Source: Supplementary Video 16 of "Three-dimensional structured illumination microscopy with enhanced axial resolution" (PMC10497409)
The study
The authors develop optical and deep learning methods to sharpen 3D SIM along the depth axis, and try them on fixed and living bacteria and mammalian cells.

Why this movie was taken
It is one of the live-cell examples, showing a second Jurkat T cell placed on a coverslip coated with anti-CD3 antibody, which activates the cell and makes it spread. The cell expresses EMTB 3× GFP, a microtubule marker (shown in white). Volumes were recorded at low light, then processed with two neural-network denoising steps and a third network that evens out resolution in x, y and z. Left: lateral (x-y) view. Right: zoomed-in perspective view. In parts of the movie the authors colour one segmented filament red and add yellow arrows at sites they want to point out. The printed clock runs from 0 to 1254.4 s; the paper gives 12.8 s per volume for its T cell series, but the file may not show every volume. Scale bars 2 µm.

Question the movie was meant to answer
How do individual microtubules behave over time in a living, activated T cell?

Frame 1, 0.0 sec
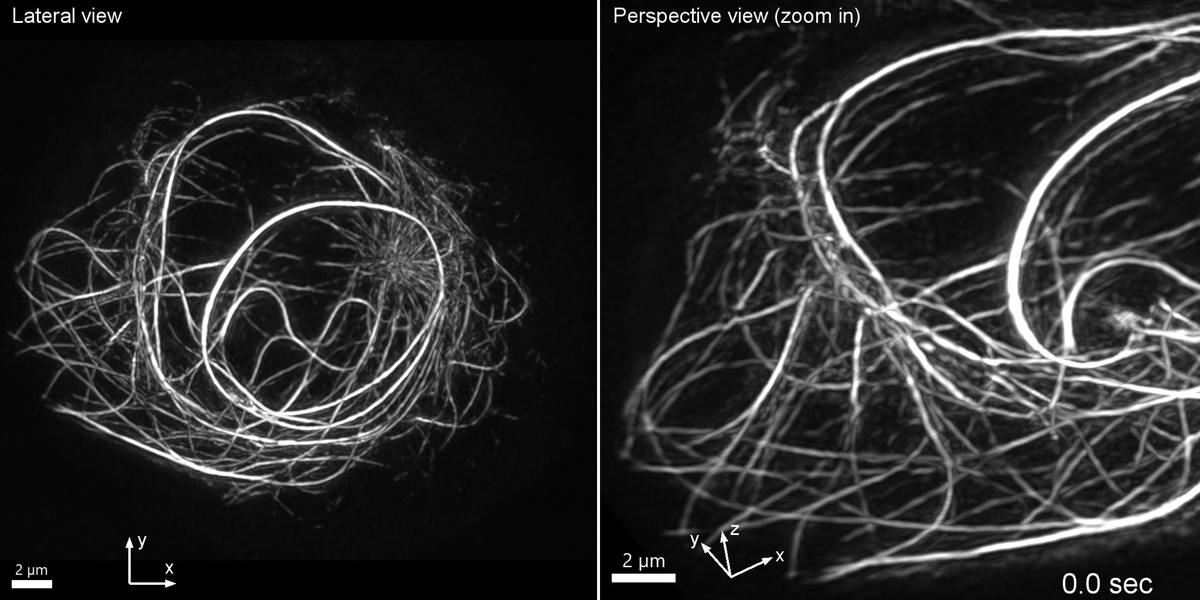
This Jurkat T cell has already spread on the anti-CD3 surface, and its microtubules form a dense cage. Anti-CD3 crosslinks the T-cell receptor complex, mimicking contact with an antigen-presenting cell. In T cells generally, that signal drives actin-based spreading and brings the centrosome toward the contact, largely through dynein pulling on microtubules, so that vesicle traffic and secretion are aimed at the target. EMTB, the microtubule-binding domain of ensconsin, labels the lattice along its whole length, so it reports filament position and shape but does not single out growing tips.

Here many filaments converge on one off-centre aster, almost certainly the centrosome, whose height above the coverslip I cannot judge from this view. Other microtubules bend along the cell margin, and the perspective view shows them curving upward around dark, filament-poor space, part of which is probably the nucleus. The very bright, smooth loops are probably bundles of several microtubules, since single filaments should be dimmer; strong EMTB expression can itself favour stabilisation and bundling. Such tight curvature implies confinement by the cortex and nucleus, or motor forces.

The series will test whether individual microtubules grow, shrink, slide or buckle over about 21 minutes. One frame cannot yet tell.

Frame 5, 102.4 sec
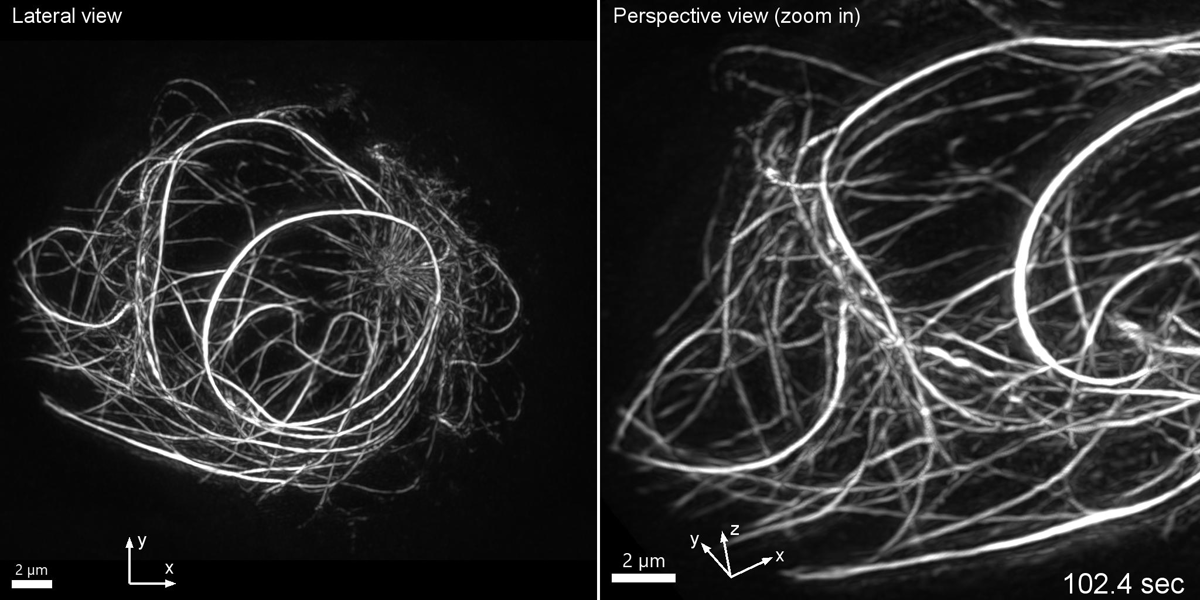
The microtubule array is behaving as two populations: thick bundles that mostly hold their course, and thin peripheral filaments that reorganise within tens of seconds. The large loop, upper loop and aster keep nearly the same shape and arrangement. They shift together by only about 0.4–0.5 µm, mostly in the first 51 s, so common drift explains little of the finer change.

In the lobe farthest from the aster, a fairly straight bundle bows into a deep hook: it is already J-shaped by 25.6 s and fully hooked by 51 s, then stays curved. Such abrupt bending suggests compressive buckling or motor-driven sliding, probably by dynein or kinesin against a fixed point. Its brightening may mean that more filaments joined, although a neighbouring bundle swinging alongside could look similar. Inside the large loop, the wavy filaments also flatten and rearrange, and thin curved microtubules appear beyond the upper loop.

Those additions could be growth or sliding. In Jurkat cells, tips grow at about 0.3 µm/s (PMC7817182), or more than 7 µm between volumes 25.6 s apart, so I cannot trace individual ends here.

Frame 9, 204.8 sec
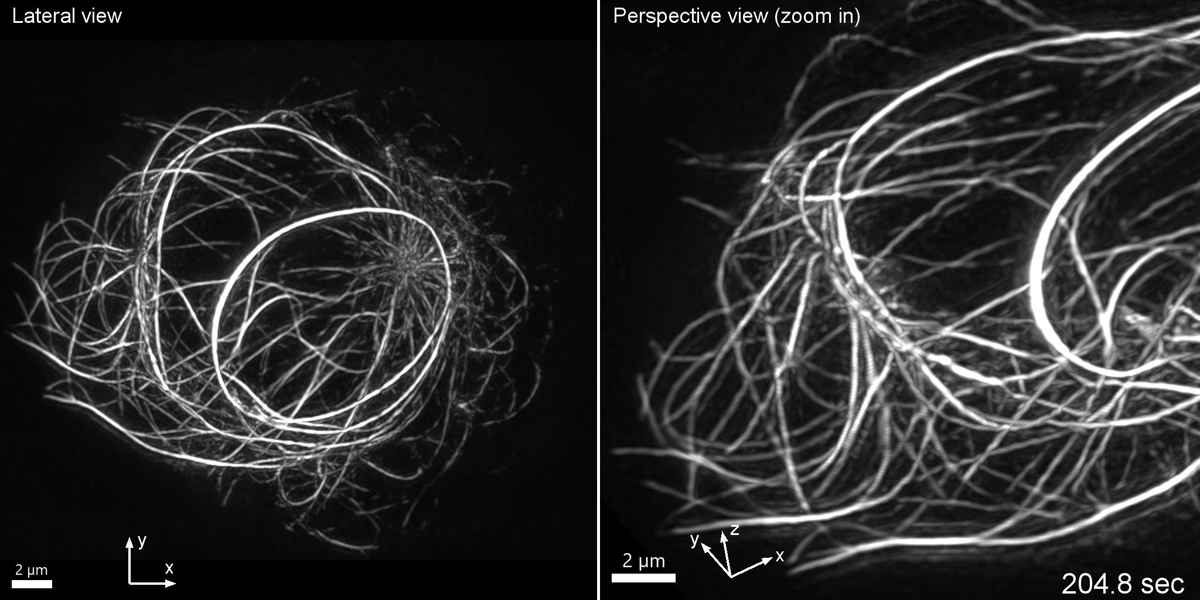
The bundles are now remodelling too, so the earlier split between stable bundles and restless thin filaments was too sharp. The hooked bundle in the far lobe holds its curve until about 179 s. By 204.8 s its single bright arc has been replaced by several thinner strands that run side by side and keep much of the same curve. That pattern favours the bundle splaying apart, probably as crosslinks let go, over a sudden spring back to straight; some depolymerisation could accompany it. Over the same minute a second bundle thickens along the lobe's margin, perhaps by gathering freed or newly arriving filaments, though nothing here traces where they came from.

The aster and its large loop shift together by roughly half a micrometre away from that lobe, mostly after 154 s, while the far side of the upper loop moves much less. This is therefore not simple whole-cell drift. Net dynein pull on the centrosome could cause it, as could local cell-shape change.

Thin microtubules also extend further beyond the upper loop and the opposite margin, some curling back, as expected if the cortex deflects growing or sliding filaments.

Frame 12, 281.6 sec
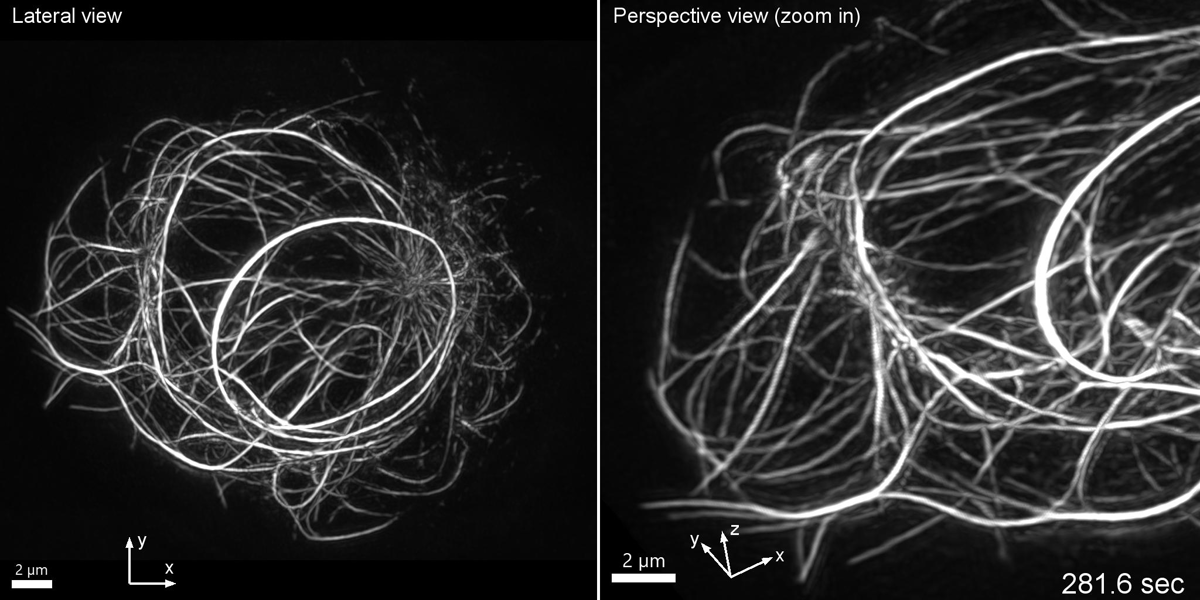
Two marginal bundles now come together, suggesting that this cell's bundles can form by lateral capture as well as by growth. At 204.8 s they run separately toward the far lobe. The outer one then swings inward, mostly between 230 and 256 s, and by 281.6 s they share a bright stem that forks into one arm along the margin and another entering the cell. The fork appears in both views, so chance overlap in projection is unlikely. Motors or cortical movement probably brought them together, with crosslinkers then zippering them. The marginal arm becomes wavy, consistent with compression or sliding, although EMTB cannot show which.

In the far lobe, the tangle of small loops opens out, and longer microtubules sweep along the edge after 230 s, by growth or sliding against the cortex.

The aster also shifts by roughly half to one micrometre, mainly after 230 s, toward the margin carrying the fork. That margin barely moves, so force on the centrosome or local deformation is likelier than whole-cell drift.

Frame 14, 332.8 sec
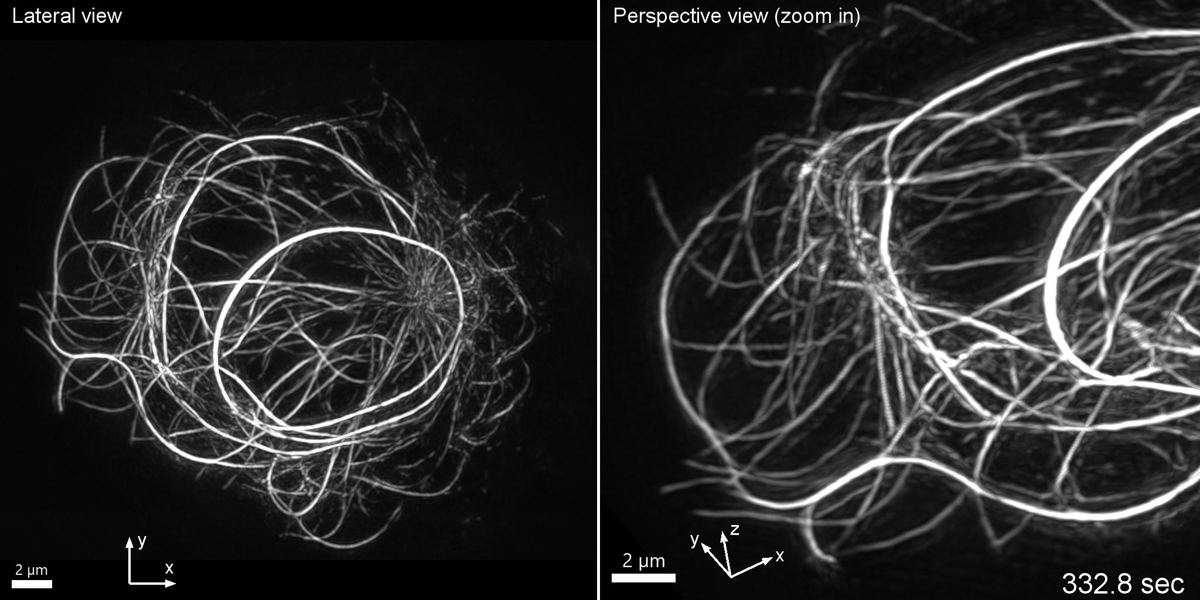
The fork proves short-lived, so the link between the two bundles was reversible rather than a lasting zipper. At 307.2 s the inward arm still joins the bright stem; by 332.8 s it has dimmed to thin filaments that seem to cross the margin, while stem and marginal arm form one continuous, bright wave. The inner filaments probably unzipped or slid along the bundle; depolymerisation could also dim that arm.

The wave deepens, which fits a bundle pushed lengthwise and buckling. A long arc along the far lobe's edge, already lying across the stem at 281.6 s, brightens as the stem's outward-pointing end thins. The two then look like one curve, but the arc's earlier presence makes separate microtubules alongside the stem likelier than one bundle bending round. Inside the lobe, straight bundles give way to thinner, curved filaments.

The aster shifts by about 0.7 µm, partly away from the lobe and partly toward the wavy margin, while the large loop and the nearest part of the upper loop follow by about 0.3–0.5 µm. Because they move together, broader cell deformation or drift is as plausible as pull on the centrosome.

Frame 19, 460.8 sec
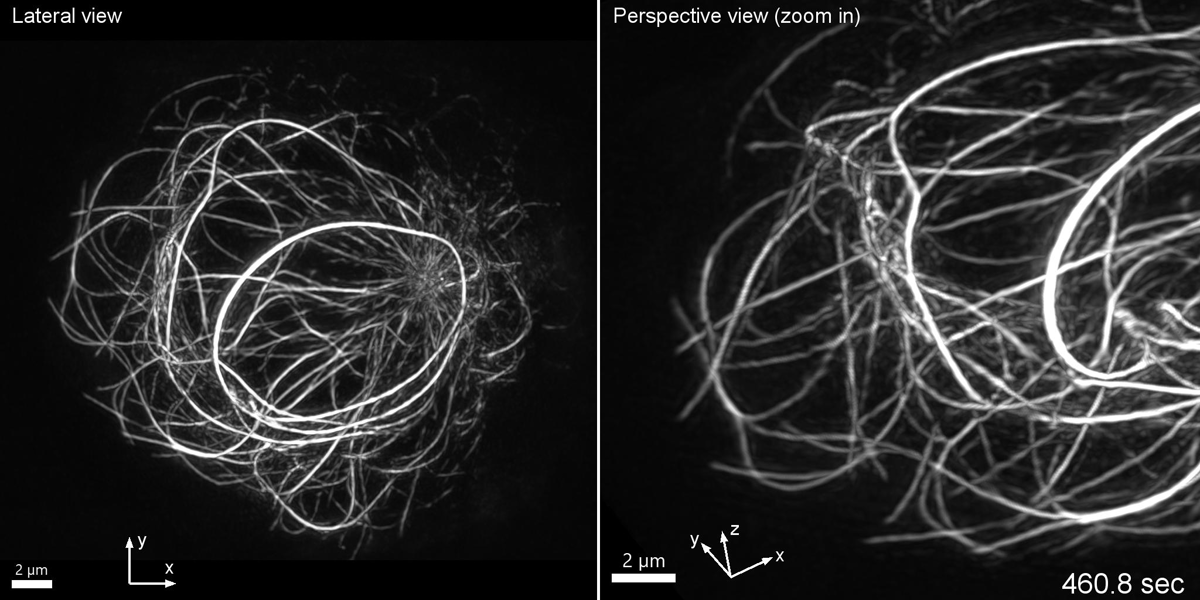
The marginal bundle comes apart from its far-lobe end. Its bright segment breaks from the lobe's arc by 358 s, then withdraws along the margin by roughly 6–8 µm, leaving thin filaments fanning across its former wave. The large loop stays bright, so bleaching does not explain this. Staggered depolymerisation, backward sliding or splaying of its members could all contribute. The thin arc persists after the bundle withdraws, which confirms that separate microtubules lay alongside it.

The upper loop, smooth until about 410 s, now bends inward into an S beside the lobe, mostly between 435 and 461 s, while its crest moves outward by about 0.7 µm. Compression that buckles the bundle would do both. Yet the S's apex lies where a thinner filament from the aster's side meets the loop, so a sideways pull through that contact is about as likely. The aster drifts back by roughly 0.6 µm toward the upper loop.

The lobe's marginal arc shifts inward by about 1 µm as straighter filaments cross it. Beyond the upper loop, thin microtubules reach further out, one with a curled end around 410–435 s, consistent with deflection by the cortex.

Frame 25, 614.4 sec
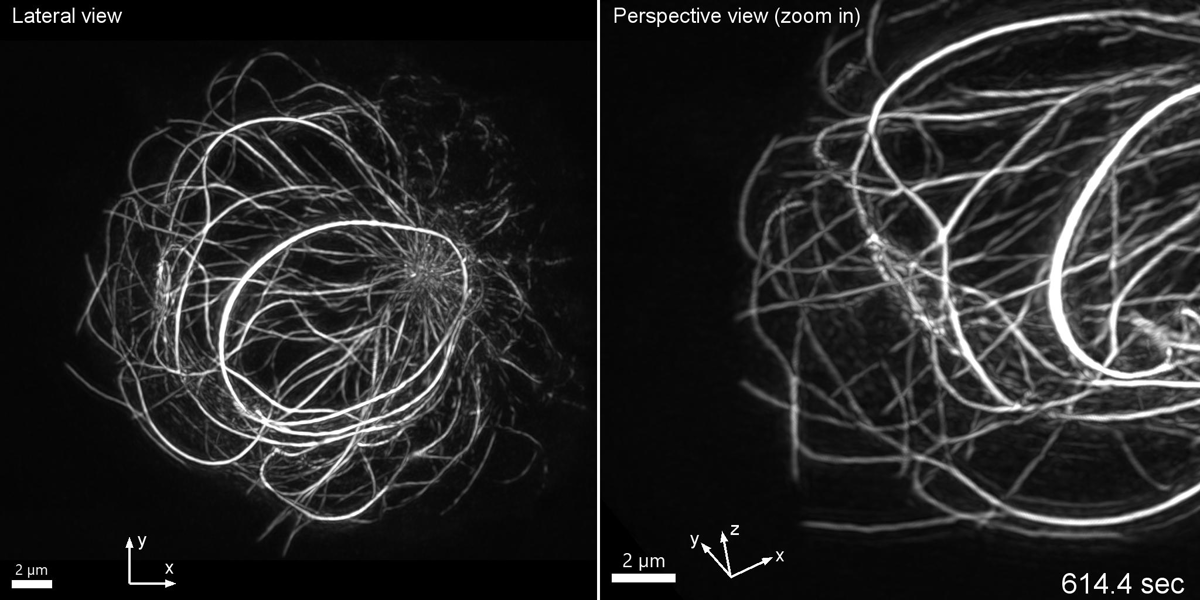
The upper loop is now bound to the filament that runs inward, roughly toward the aster, so its bend probably owes more to sideways pull than to compressive buckling. By 486 s the bend has sharpened into a Y whose third arm is this filament, taut and fairly straight. Free buckling should give a smoother curve. The junction persists through 614 s, so crosslinking is likelier than chance crossing, although only tension could show who pulls.

The junction also travels slowly along the bundle, about 1.5 µm toward its stem in roughly 130 s, far slower than typical motor stepping. Gradual unzipping fits, as does a crosslink dragged against resistance.

In the far lobe, the marginal arc gives way to many thin curved microtubules. The array's faint outer edge draws inward steadily by about 1 µm, and its denser part by nearly 2 µm, mostly after 563 s. Opposite it, filaments loop further beyond the upper loop. The aster and large loop move by less than half a micrometre, so both changes are largely local, probably reflecting cortical reshaping or microtubule turnover.

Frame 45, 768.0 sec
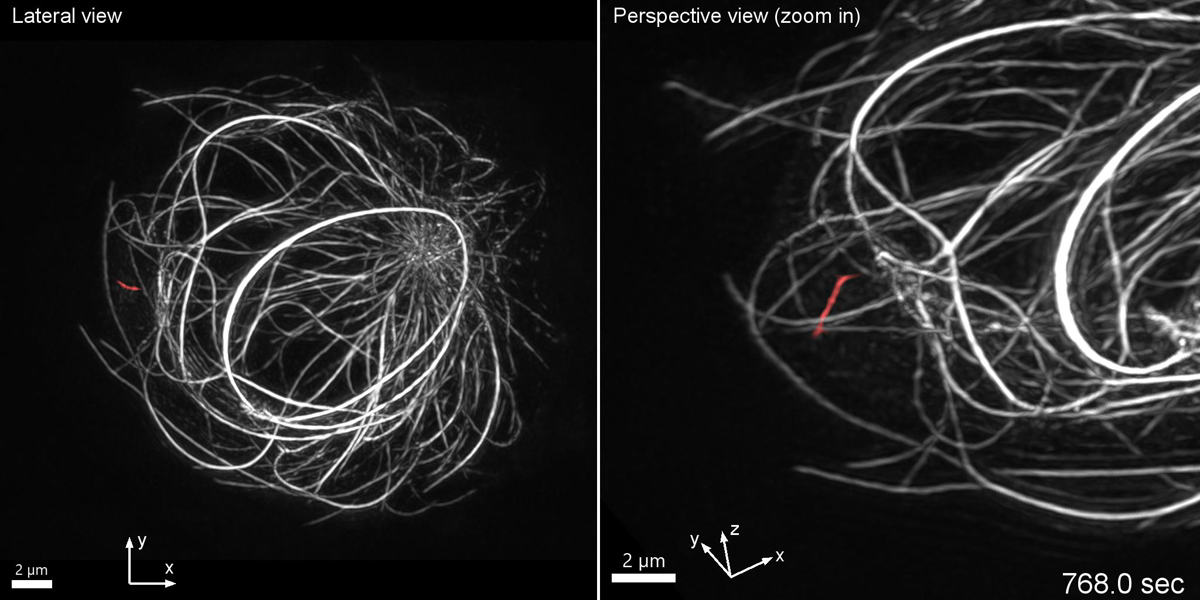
The authors now colour one short microtubule in the far lobe, and it lengthens. Between 716.8 and 768 s it goes from about 1.5 to 2.4 µm by the perspective view's scale bar. The lateral view also shows it longer, though matching the two views suggests that bar overstates length about 1.5-fold, so the proportional gain is firmer. At about 0.02 µm/s or less this is far slower than the 0.3 µm/s of Jurkat plus ends (PMC7817182), so growth interrupted by pauses is plausible, as is sliding or tilting. It has no visible link to the aster, so it may be a non-centrosomal or severed filament, unless the rest is too faint or lies outside the imaged depth.

It is easier to single out because most thin filaments around it leave the lobe by about 717 s, through depolymerisation or sliding, completing a retreat of the lobe's edge by nearly 4 µm since about 256 s. Beyond the upper loop, curled filaments give way to straighter ones projecting outward.

The Y junction persists but slows, moving about 0.8 µm along the loop in 154 s, roughly half its earlier speed. Either a crosslink dragged against resistance or slow unzipping still fits. Its inward arm now resolves into at least two strands. After 691 s the aster shifts by roughly 0.5–1 µm toward the upper loop, whose crest stays put.

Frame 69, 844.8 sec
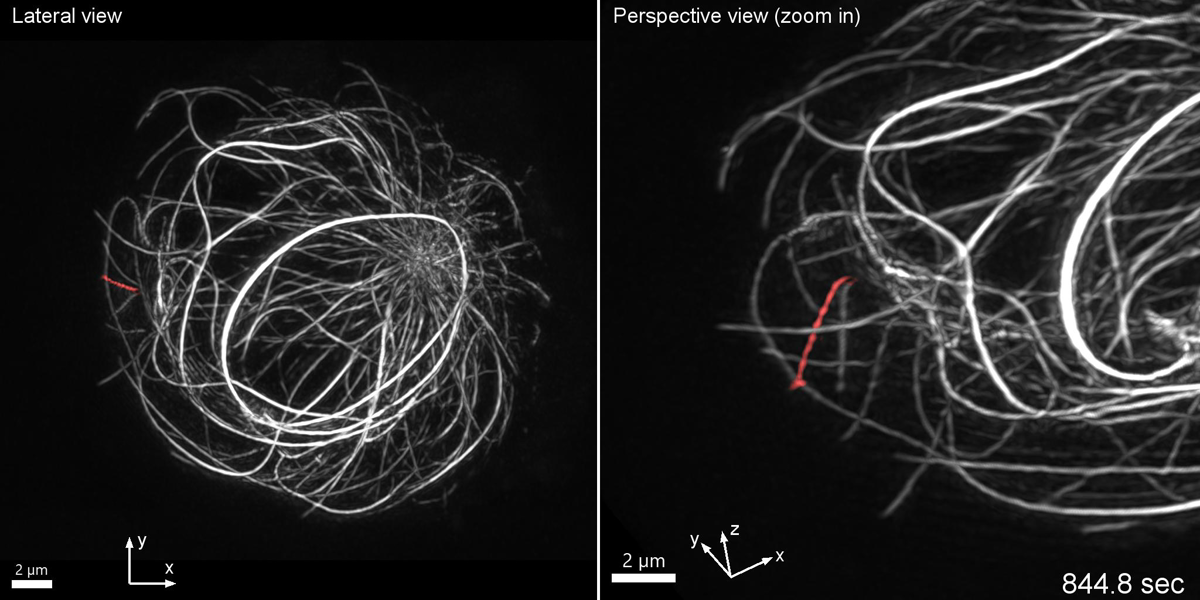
The coloured microtubule keeps lengthening, then pauses. Its inner end holds its place while its outer end advances toward the lobe's edge, taking the filament from about 2.5 to 4 µm by the perspective bar, before 819 s, with no gain by 844.8 s. The two views together show that it runs steeply through the depth of the cell, with its outer end heading away from the z arrow, probably toward the coverslip. One-ended extension favours tip growth over tilting. It excludes sliding only if the inner end is a true end: that end stays at nearly constant depth, and in another cell of this study the imaged slab is only about 4 µm deep and cuts filaments off at its top. A hidden continuation toward the aster therefore remains possible. The stall comes as the outer end reaches the marginal filaments at nearly its lowest depth, so it may have met the cortex facing the coverslip, though a spontaneous pause looks the same.

The upper loop's crest sinks inward by roughly 1–1.5 µm, steadily throughout the interval, changing from a round arch to a straighter limb with a tight corner by 819 s. The aster and large loop stay put, so the force is local: probably cortical pushing or pull from crosslinked filaments. Beyond the loop, straight projections curl into hooks, as expected if the cortex turns them. The Y junction survives this deformation although its inward arm thins, which supports a firm crosslink.

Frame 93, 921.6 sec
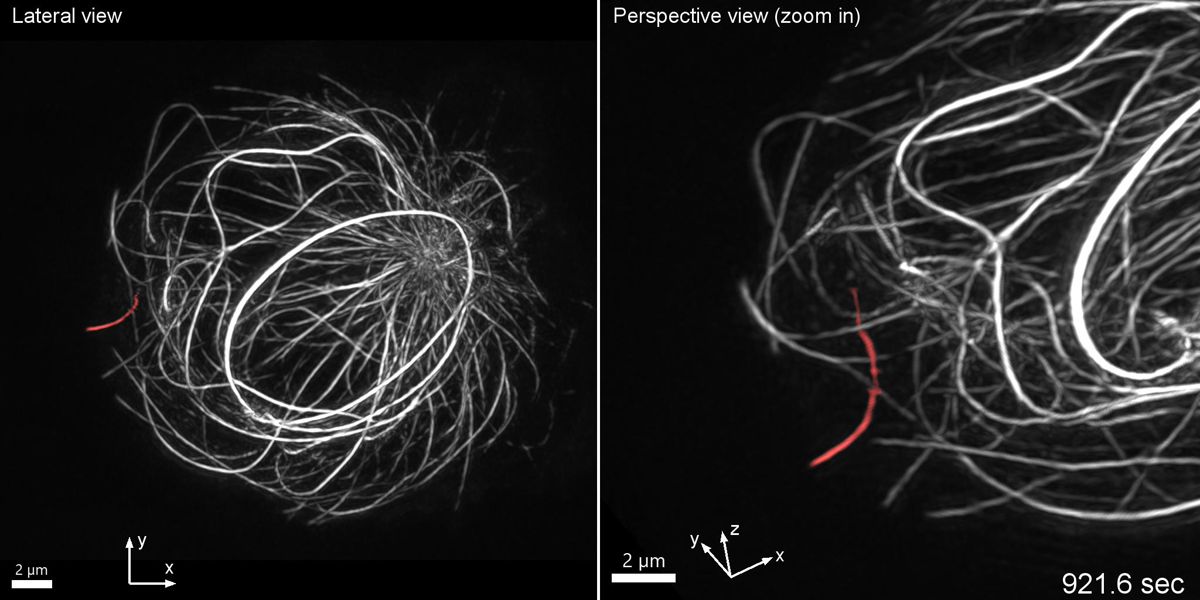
The coloured microtubule resumes lengthening, probably at its outer end, since its inner end stays within about half a micrometre of its place. By the perspective bar it goes from about 4 to 6.5 µm, gaining about 2 µm by 870 s, or roughly 0.05–0.08 µm/s. In that same interval its outer part swings sideways by about 2.5 µm, toward the margin that earlier carried the fork, so a lateral push or pull acts on it as it grows. The authors' arrow marks the resulting bend, where it crosses a marginal filament. Its tip continues beyond that filament but no longer descends, consistent with a tip deflected along the cortex facing the coverslip, so the earlier stall was not a final stop. A contact or crosslink may bend the shaft while the cortex turns the tip. The kink relaxes into a smooth arc by 896 s, as expected for a stiff filament under load. Its inner part thins late, perhaps from partner loss or a change in depth.

The upper loop and Y junction shift inward by roughly 0.5–1 µm together, about twice as far as the large loop, while the loop's top becomes wavy. The junction's inner arm also looks more sinuous, which weakens the case that tension in this arm drives the movement; local cortical pushing fits better. The junction itself still holds.

